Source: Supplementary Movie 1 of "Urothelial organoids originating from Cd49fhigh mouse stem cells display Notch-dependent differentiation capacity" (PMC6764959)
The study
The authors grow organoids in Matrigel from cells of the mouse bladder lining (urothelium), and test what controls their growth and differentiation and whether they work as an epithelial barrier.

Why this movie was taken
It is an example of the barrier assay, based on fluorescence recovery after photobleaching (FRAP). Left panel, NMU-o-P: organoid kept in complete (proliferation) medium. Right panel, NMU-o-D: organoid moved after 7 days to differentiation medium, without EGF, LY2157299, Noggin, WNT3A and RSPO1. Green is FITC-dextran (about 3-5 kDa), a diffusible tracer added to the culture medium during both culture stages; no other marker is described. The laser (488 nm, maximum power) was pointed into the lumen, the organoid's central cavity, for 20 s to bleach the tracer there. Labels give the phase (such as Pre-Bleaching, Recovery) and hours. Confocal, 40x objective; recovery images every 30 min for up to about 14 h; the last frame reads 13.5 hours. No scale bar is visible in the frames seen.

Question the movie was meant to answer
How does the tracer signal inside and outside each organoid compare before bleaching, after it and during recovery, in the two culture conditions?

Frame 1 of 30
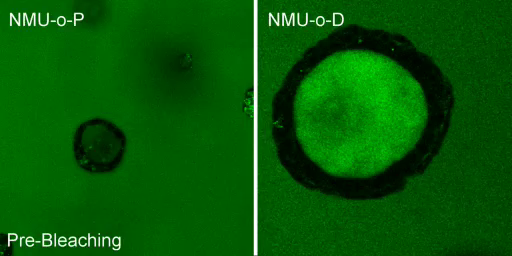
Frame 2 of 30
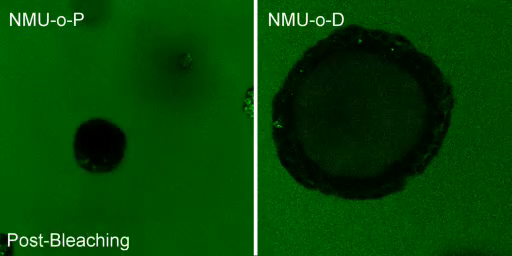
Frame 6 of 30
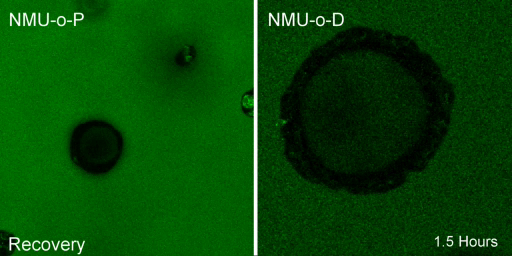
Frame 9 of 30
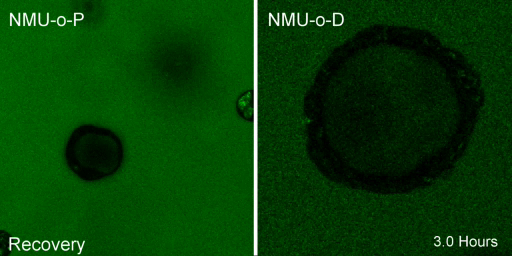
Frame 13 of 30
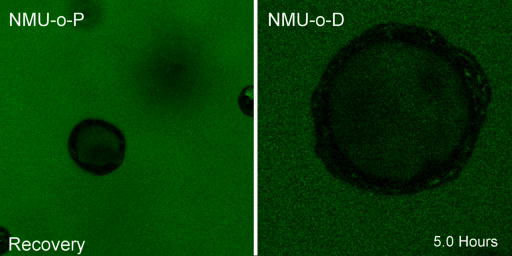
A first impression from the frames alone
Luminal signal starts well above the surrounding gel. The frame shows the lumen about 1.75 times as bright as its gel, which passive equilibration of a free tracer cannot produce. Candidates are dextran trapped before sealing and concentrated by water absorption, vesicular transport into the lumen, binding to luminal material, a more alkaline lumen (FITC brightens with pH), or autofluorescence. The later frames create a tension: the same cavity then appears to inflate and dilute its contents, so concentration by water loss would require a reversal from absorption to secretion. This needs explaining before the lumen signal is read as permeability.

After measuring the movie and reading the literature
Differentiated bladder organoids start with bright, dye-filled lumens
Before bleaching, the cavity of the one differentiated bladder organoid filmed glows 1.6 to 1.9 times as brightly as the gel around it; the paper itself plots this (6 of 7 such organoids above 1) as dye retention, and its design diagram suggests, without proof, that the dye was trapped before it was withdrawn outside.

The cause of this bright lumen cannot be tested here: there is one movie, no tracer-free organoid and no record of tracer in the medium. The brightness itself is real. In frame 1 the differentiated (D) organoid's cavity is unsaturated and 1.6 to 1.9 times the gel, with a dark wall between. The proliferative (P) organoid beside it is at about 0.5. That is one of each; the paper's plot gives 6 of 7 D organoids above 1 and none of 5 P, probably including these two.

The reader is right that passive equilibration with the present bath would not give this ratio. The design matters, however. The Results say tracer was in the medium in both stages, yet Fig. 3a draws medium with FITC-dextran, then without it, before imaging. In the general protocol organoids also move whole into fresh Matrigel at day 7. If outside tracer fell after the wall sealed, the lumen simply keeps an older, higher level. The authors call it retention and read it as tightness. I put this at about 60%.

The later frames support this only in part. The D lumen never regains its excess, whereas the P lumen returns to its starting ratio or above. From frame 10 to 24 the D lumen swells from 1.17 to 1.98 times its post-bleach volume while gel-normalised content stays at 0.54-0.61, as for a fixed pool being diluted; but this holds only for a suitable background value and fails at the end. Against it, content relative to gel doubles between frames 3 and 10, and rises 1.2-fold in absolute terms; Fig. 3d also shows partial recovery in several D organoids. Gel brightness and noise change at the same time, so this may be an imaging change. If it is real leak, the excess could not have been held for days, and tracer must have been lowered shortly before imaging.

Trapping needs no absorption, so the reader's proposed reversal to secretion is unnecessary, though not excluded. Vesicular delivery, alkaline pH, binding and autofluorescence also remain open; a referee objected that the assay was not validated.

The nearest outside work loads intestinal organoids with dextran and washes it out; there, and when tracer stays in the medium, a bright lumen is read as leak. What remains is a caution: the meaning of lumen brightness depends on when tracer was present, and text and figure disagree on that. The finding is already plotted in the source and most likely ordinary retention.

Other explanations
1) Vesicular delivery into the lumen (about 8%): endocytic gene sets are up in D, but the 1 filmed D lumen does not regain excess in 13.5 h; laser damage could have stopped transport. 2) Concentration by water absorption (about 5%): this lumen swells during recovery; an earlier reversal is not excluded. 3) Alkaline lumen brightening FITC (about 10%): untested; could add to trapping. 4) Autofluorescence or binding to luminal material (about 10%): the signal bleaches by about 80% in 20 s, which does not discriminate; no tracer-free control is shown. 5) Display or optics (about 3%): no saturation, dark wall, same sign in Fig. 3c. About 4% is left for mixtures or others.

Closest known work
Nearest is the source, PMC6764959 (opened): same movie and same excess, plotted and called retention. Nearest elsewhere, PMC5793346 (opened): mouse intestinal organoids loaded from outside with 4 kDa FITC-dextran, dextran removed, washed five times, luminal fluorescence measured above the surroundings; same load-and-wash logic, but minutes of loading and read as permeability. PMC8164603 (opened): human colon organoids with 24 h FITC-D4, higher lumen/basal ratio read as leak. PMC3339854 (opened): Caco-2 spheroids, 4 kDa dextran flux into the lumen. PMC11269295 (opened): 3 kDa dextran enters pancreatic cancer organoid lumens with fluid. PMC9418144 (opened): bovine enteroid dextran assay, passages read not informative. Left as new: only the note that text and Fig. 3a disagree on when tracer was present, and that a ratio above 1 is not explained.

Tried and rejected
Saturation: lumen maximum 216, rejected. Gel choice: ratio 1.6-1.9 for all gel regions. Outer radius cubed as volume: apparent content fell by half, but this ignores wall thinning and gel dimming; inner radius used instead. My first reading, that the early D rise is mostly gel dimming, is withdrawn as a firm claim: the lumen also rises in absolute terms and, if imaging sensitivity fell, real influx occurred. Same measurement on P does find recovery, so it can see one. Literature searches gave no case of tracer above bath concentration in urothelial organoids.

